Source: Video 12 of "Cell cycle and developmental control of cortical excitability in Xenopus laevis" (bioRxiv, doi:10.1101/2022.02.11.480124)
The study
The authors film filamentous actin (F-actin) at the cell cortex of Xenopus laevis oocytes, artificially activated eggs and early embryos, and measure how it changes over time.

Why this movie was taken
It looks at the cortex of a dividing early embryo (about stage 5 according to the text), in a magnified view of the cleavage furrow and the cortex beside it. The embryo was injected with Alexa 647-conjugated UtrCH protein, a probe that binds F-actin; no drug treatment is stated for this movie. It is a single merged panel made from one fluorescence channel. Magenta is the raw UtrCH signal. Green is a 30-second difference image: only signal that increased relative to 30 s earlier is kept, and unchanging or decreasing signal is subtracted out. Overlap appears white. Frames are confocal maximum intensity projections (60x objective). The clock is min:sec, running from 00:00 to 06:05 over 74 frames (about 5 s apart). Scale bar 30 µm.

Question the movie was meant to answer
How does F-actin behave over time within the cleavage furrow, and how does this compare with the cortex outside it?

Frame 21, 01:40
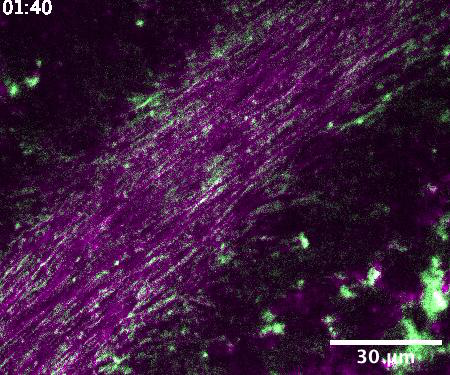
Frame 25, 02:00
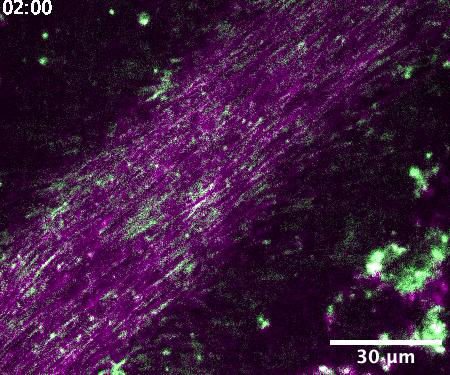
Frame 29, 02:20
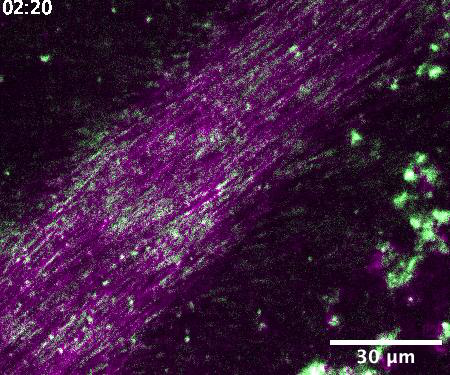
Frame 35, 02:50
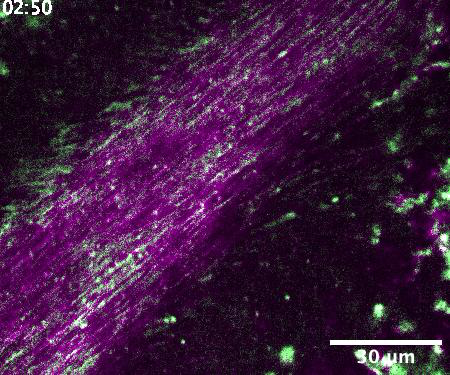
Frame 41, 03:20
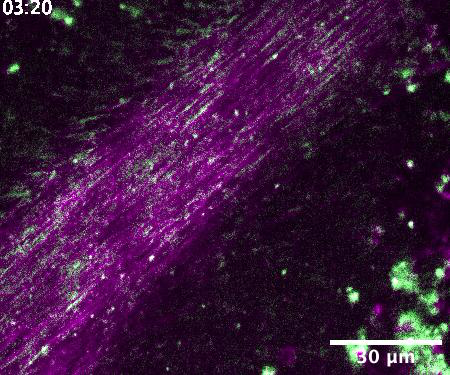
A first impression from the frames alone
Lengthwise wave within the furrow starts beside a bright cable and outruns the cable array. Gains that had clustered around a bright central cable broaden by 02:15. Their strongest part then moves about 20 µm lengthwise between 02:20 and 02:40, while the cable slides only about 6 µm by 02:50. The furrow therefore appears to carry repeated waves over a persistent array. Unlike the 04:50 wave, this one has an interior origin, which suggests that dense or tense cables could act as ignition sites or guides. That role is inferred.

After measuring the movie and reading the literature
Actin waves run lengthwise along a frog furrow
In one dividing frog embryo, a pulse of new actin shifted along the cleavage furrow two to five times faster than the actin cables slid, but the bright cable it seemed to start from was not bright beforehand, so cables are not shown to trigger it.

This is one wave in one embryo, and its cause could not be tested: there is no Rho or myosin channel, no ablation and no second recording. Movie 11 is the same recording as movie 12.

During frog cleavage the furrow carries aligned actin cables crossed by waves of new actin. The first reader saw a wave leave a bright cable and run along the furrow faster than the cables slid.

The gain is real. In the half facing the active patches, its strongest part shifted 21 um lengthwise between 02:20 and 02:40, while cables there slid 5-8 um in 50 s. Sliding alone predicts 2-17 units of gain where 43-49 are seen, and removing motion leaves 35-47. F-actin therefore accumulates locally.

The shift is mostly a hand-over. Peaks stay almost still, then another site takes over. Longer measures give 0.34-0.74 um/s, roughly two to five times local flow. Pooled over the furrow, the pattern moves 8 um along and none across in 20 s, but diagonally by 30-40 s. Order along the furrow beats shuffled data in 4 of 4 bands. Patch by patch it is weaker: 7 of 12 moved mainly lengthwise, 9 of 12 down-left (p=0.15), 4 of 12 faster than nearly all flow. Whether neighbours trigger each other or fire in sequence is open.

Ignition by cables is not supported. The site stood at the 16-25th percentile of furrow brightness at 00:50-01:05 and the 99th at 01:35; a second site rose from the 7th-11th. Of 12 patches, 6 began above median brightness, no different from chance, though the same test clearly detects brightening after onset. Against this, the cable site had been bright about 60-90 s earlier, a faint line precedes the gain, and 12 patches cannot exclude a weak bias. The bright cable is more simply read as something the wave thickened; that is inference.

The source paper reports travelling furrow waves over relatively stable cables and arrows a front. Its kymographs cross the furrow, and its method measures period, amplitude and width; Fig 3 and Supp Fig 3 do not resolve furrow waves. Related work shows the same wave class; a probable earlier source was not open. What is left is modest: lengthwise, stepwise hand-over ahead of cable flow in some waves of one furrow, and a negative origin test.

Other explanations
1. Sliding cables create the green. For: flow runs the same way in the facing half. Against: sliding alone gives 2-17 of 43-49. About 0.03.
2. Patches pulse independently or in phase sequence, with no neighbour-to-neighbour triggering. For: stationary peaks then jumps, near-synchronous peaks over 24 um, optic flow 0.1 um/s, 9 of 12 down-left not significant. Against: block-shuffle test (4 of 4 bands) and pooled shift with a preferred sense. About 0.25; phase wave and triggered wave cannot be separated.
3. Bright cables ignite waves. For: 3 of 12 patches began on ground above the 80th percentile, and this site was bright about 60-90 s earlier. Against: only 6 of 12 began above the median; flow-followed mean percentile 0.53, p=0.61 vs uniform; other thresholds 0.48 (N=12) and 0.60 (N=8), also not significant. The same test does detect brightness 20 s after onset (mean 0.83, p<0.001), so it can see a bias. N is too small to exclude a weak one. About 0.15.
4. Tilt or focus. For: the facing edge darkens late. Against: patches rise and fall locally in fr 19-36. About 0.05.

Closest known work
Nearest: source preprint 10.1101/2022.02.11.480124 (opened): same recording, travelling furrow waves over stable cables. Left as new: lengthwise stepwise hand-over measured against cable flow, and the origin test at the bright cable.
PMC9206115 (passages opened): F-actin and RGA-3/4 in frog furrow waves, with difference kymographs; no lengthwise speed or cable test in the passages read.
PMC10918254 (passages opened): furrow and nonfurrow wave classes; waves are assembly and disassembly, not myosin transport.
PMC4905281 (passages opened): Rho-actin excitable theory of the furrow; no cable guidance in the passages read.
PMC4849138 (tried as Bement 2015): not in the open collection, so furrow wave direction may already be shown there.
PMC9092214 (listing only): topography-guided actin waves in migrating cells, an analogy.

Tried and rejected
Against or weak: 9 of 12 down-left, p=0.15; 8 of 12 and 6 of 8 at other thresholds, p=0.39 and 0.29; two of 12 patches run up-right; diagonal pooled shift at 30-40 s; gain optic flow 0.1 um/s; mid-band peak regression r=-0.39, not used; zero or near-zero best slope in four of five bands of main fr 21-59; weak period autocorrelation 0.12-0.30; cable site bright 60-90 s before.
Discarded for method: slant stacks on fr 16-45 alone (edge of range, NaN); repeatedly interpolated advection, replaced by single-warp; first movie 11 alignment (redone). Pre-furrow rows in a check are a loose control because pan-cortical waves dominate. Patches are linked by thresholding, so large ones may merge several waves. A purely interior origin was not adopted.

